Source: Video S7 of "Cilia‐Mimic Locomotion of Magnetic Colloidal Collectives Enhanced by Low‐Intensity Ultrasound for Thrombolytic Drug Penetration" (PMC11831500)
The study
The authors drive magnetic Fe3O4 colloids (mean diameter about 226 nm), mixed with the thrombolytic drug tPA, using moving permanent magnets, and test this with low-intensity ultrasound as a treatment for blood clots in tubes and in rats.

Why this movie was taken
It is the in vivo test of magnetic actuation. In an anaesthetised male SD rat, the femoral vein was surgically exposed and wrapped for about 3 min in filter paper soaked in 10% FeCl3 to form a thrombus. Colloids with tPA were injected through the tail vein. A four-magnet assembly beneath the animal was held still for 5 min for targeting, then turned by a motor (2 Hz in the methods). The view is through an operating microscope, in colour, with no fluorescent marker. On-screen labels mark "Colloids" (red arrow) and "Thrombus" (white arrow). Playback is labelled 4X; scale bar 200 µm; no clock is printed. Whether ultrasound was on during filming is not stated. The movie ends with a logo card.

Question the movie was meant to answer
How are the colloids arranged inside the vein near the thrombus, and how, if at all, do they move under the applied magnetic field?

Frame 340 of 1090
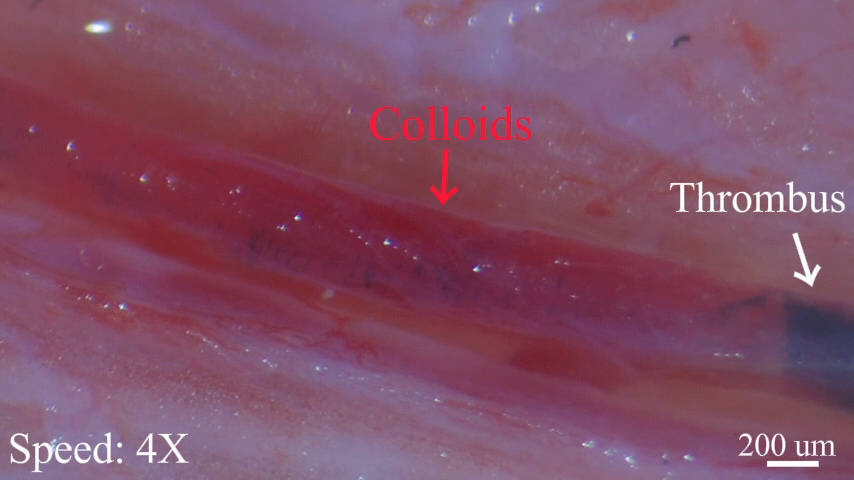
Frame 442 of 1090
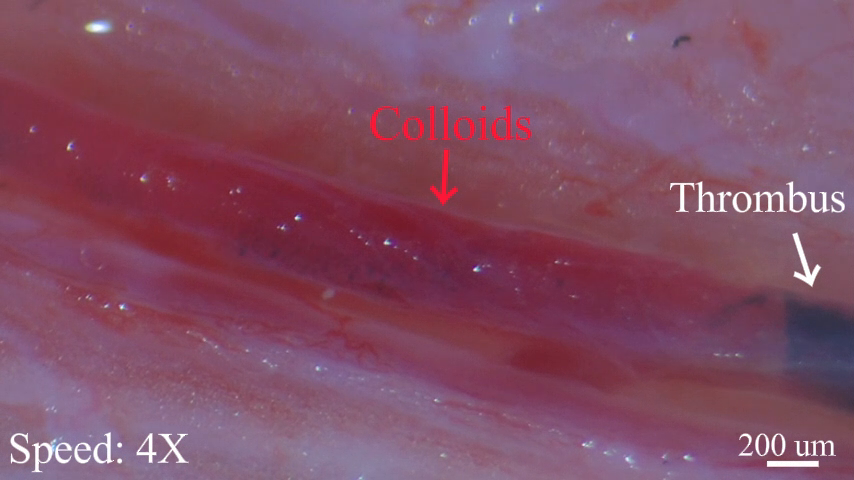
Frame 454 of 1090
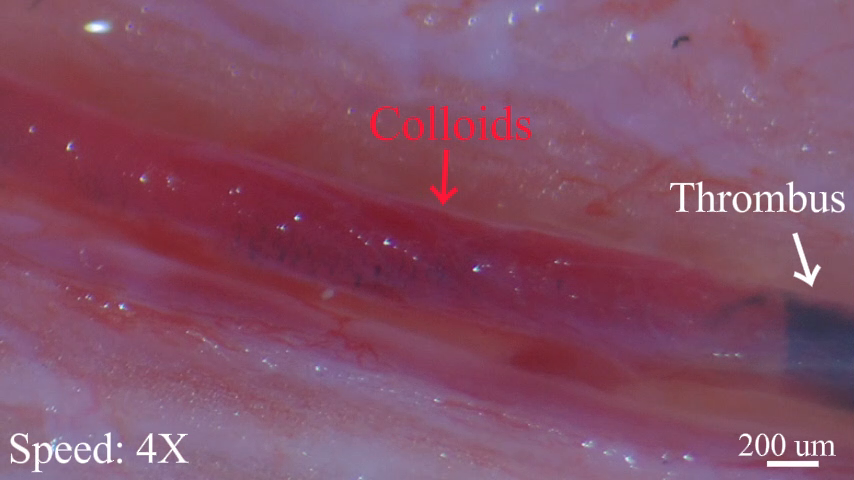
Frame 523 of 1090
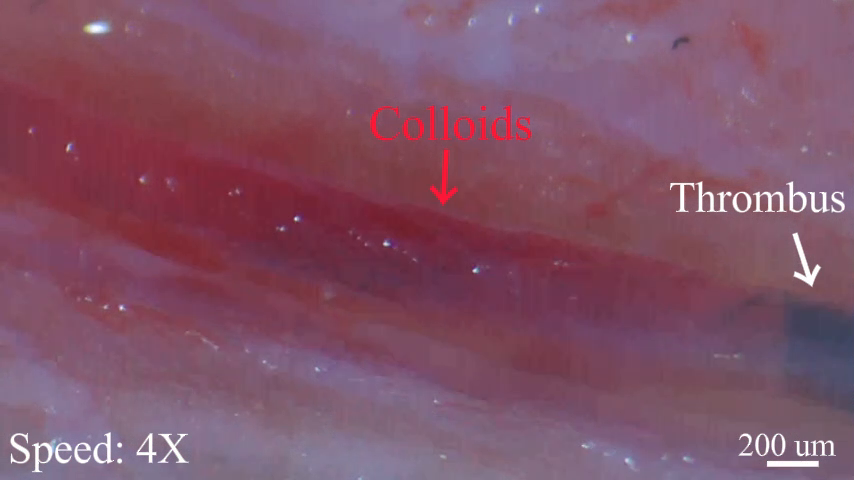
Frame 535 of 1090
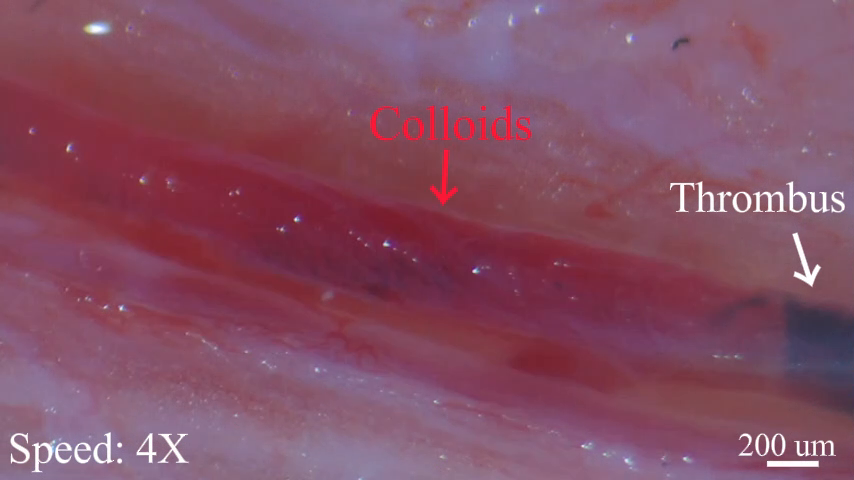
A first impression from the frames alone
Part 2 probably ends before the stage at which Part 1's colloids regathered. Seen: in both parts the dark aggregates pale soon after turning begins (about 253 to 319 in Part 1, about 829 to 922 in Part 2). Part 1 later condenses into a compact patch (about 535 to 706), while Part 2 only shows a thinning haze. Inference: using the printed 4X and 2X labels, the roughly 228 frames of turning in Part 2 equal about 114 Part 1 frames, so Part 2 ends at the equivalent of about frame 367. At that stage Part 1 was also pale and not yet compact. The two parts may therefore show one sequence (turn, fragment, slowly regather), with Part 2 cut off before regathering. This removes an apparent contradiction between the views and suggests that fragmentation comes before collective transport. It assumes that both labels are correct and the clips share one frame rate.

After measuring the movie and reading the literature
Second vein clip stops before any compact patch
Two short clips from a rat vein both show dark magnetic clumps fading, and the second covers too little real time to show the compact patch that forms in the first, but nothing shows that it would have formed one.

The question is whether two views of magnetic colloid in a rat femoral vein disagree, or whether the second stops too early. What cannot be tested comes first: there are no raw time stamps, no field settings per clip and no longer Part 2. A shared sequence is therefore an inference from one clip per view.

The compact patch is seen in 1 of 2 clips. The printed speeds are plausible: tissue twitches recur every 20 frames in Part 1 and about 42 in Part 2, though the latter rests on five irregular intervals. Part 2's turning thus spans the equivalent of Part 1 up to about frame 367, before the patch became compact. That part of the finding stands.

The matched paling does not. In Part 2 a stationary clump turns from 829 and then fades. In Part 1 rods hold their orientation to about 245, yet strongly dark area has already fallen from 0.074 to 0.019 by 241 while they drift left. Total darkness fell less, from 5.04 to 3.56. Paling that starts with turning is 1 of 2.

At the matched time the trends may differ. Part 1's patch is faintest against its flanks at about 321 and has recovered by 381, with a narrower spread. But total darkness and area show no rise by then, and half-width is inconsistent, so early regathering is suggestive only. The later patch is visible in clear frames. Part 2 fades to its last frame against a flat placebo.

The patch's centroid turns at about 378 and moves right by about 160 pixels while darkening. The source's Fig 6c, with the same highlights, shows the patch left, right, then left at 1, 2 and 3 min. I infer to-and-fro transport, not a final gathering stage. The magnet sits on a robotic arm and the authors steer by direction and position in dishes; whether that drove this reversal is untested. Milky veils begin at 443, after the reversal.

Loss of colloid to flow or depth, or different field settings, fits Part 2 equally well; the paper's own tube loses colloid at higher flow. Fragmentation of chains followed by swarm formation is known in vitro, most closely in PMC9299543. The paper shows the shuttle but, in passages read, does not discuss fading or compare the views.

Verdict: Part 2 is probably too short to show a compact patch (75%). That it would have regathered is unproven (about 30%). Interest is low.

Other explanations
(1) Part 2 colloid leaves the view, sinks or is washed away. For: loss is monotonic to the last frame; a tube empties after the motor starts at higher flow in Fig 2f. Against: no departing stream in the kymograph. About 35%.
(2) Different magnet position, direction or colloid load in the two clips. For: different starting arrangements; paper steers by rotation direction and position; robotic arm. Against: both title cards say TFV-MF and the site looks the same (a check and supplied frames). Settings untested. About 50%, compatible with (1).
(3) Operator intervention visible as the milky veil started the Part 1 reversal. For: veils at 443-447, 521-535, 597-603, 635-659, 689-701, nature unknown. Against: best break 374-386 precedes the first veil. About 15%; a role in later compaction is not excluded.
(4) Regathering is a haze or exposure artefact. Against: patch is visible in clear frames 541-591 and 705-711 and its centroid moves steadily. About 5% for the late patch; higher, about 30%, for the small early darkening at 361-381.
(5) Fade is only rods standing toward the camera. Against as full account: broad darkness falls as well as texture. About 15%.

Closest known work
Nearest opened: PMC9299543 (passages). Same: particle chains rotate rigidly below a modified Mason number of 1 and fragment above it, then form swarms; estimated at about 2 Hz, seen at 5 Hz. Differs: other particles and field, no comparison of two vein views.
PMC6904566 (passages): a dynamic field disassembles and spreads clusters, a rotating field then shrinks them into a swarm, also in whole blood; two deliberate field programmes, not one turning magnet.
PMC10042322 (passages): short Fe3O4 chains merge into an upstream-moving vortex swarm; higher frequency.
PMC11831500 (source, passages and figures): Fig 6c gives the shuttle.
PMC6265696 (search listing only): static Fe3O4 clusters then rotated, with urokinase.
Left as new: only the timing comparison of the two clips and the fading phase in a vein, n = 1 each.

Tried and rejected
Container frame rate: not recoverable, only PNGs; twitch intervals used instead. Late rise in Part 2: last frames hinted at one (0.003 to 0.012 of pixels), but the all-frame texture series is flat. Veil as start of the reversal: rejected, break 374-386. Thresholded Part 2 centroid after about 960: no pixels left, discarded. Temporal baseline in Part 2 removes residual colloid, so the flank comparison was used, and darkness values are not directly comparable between the clips. First strip was placed too low on the vein and was re-centred. Fig 6c was matched to frames by eye only. My first draft called early regathering in Part 1 established; total darkness, area and half-width do not support that, so it is narrowed.

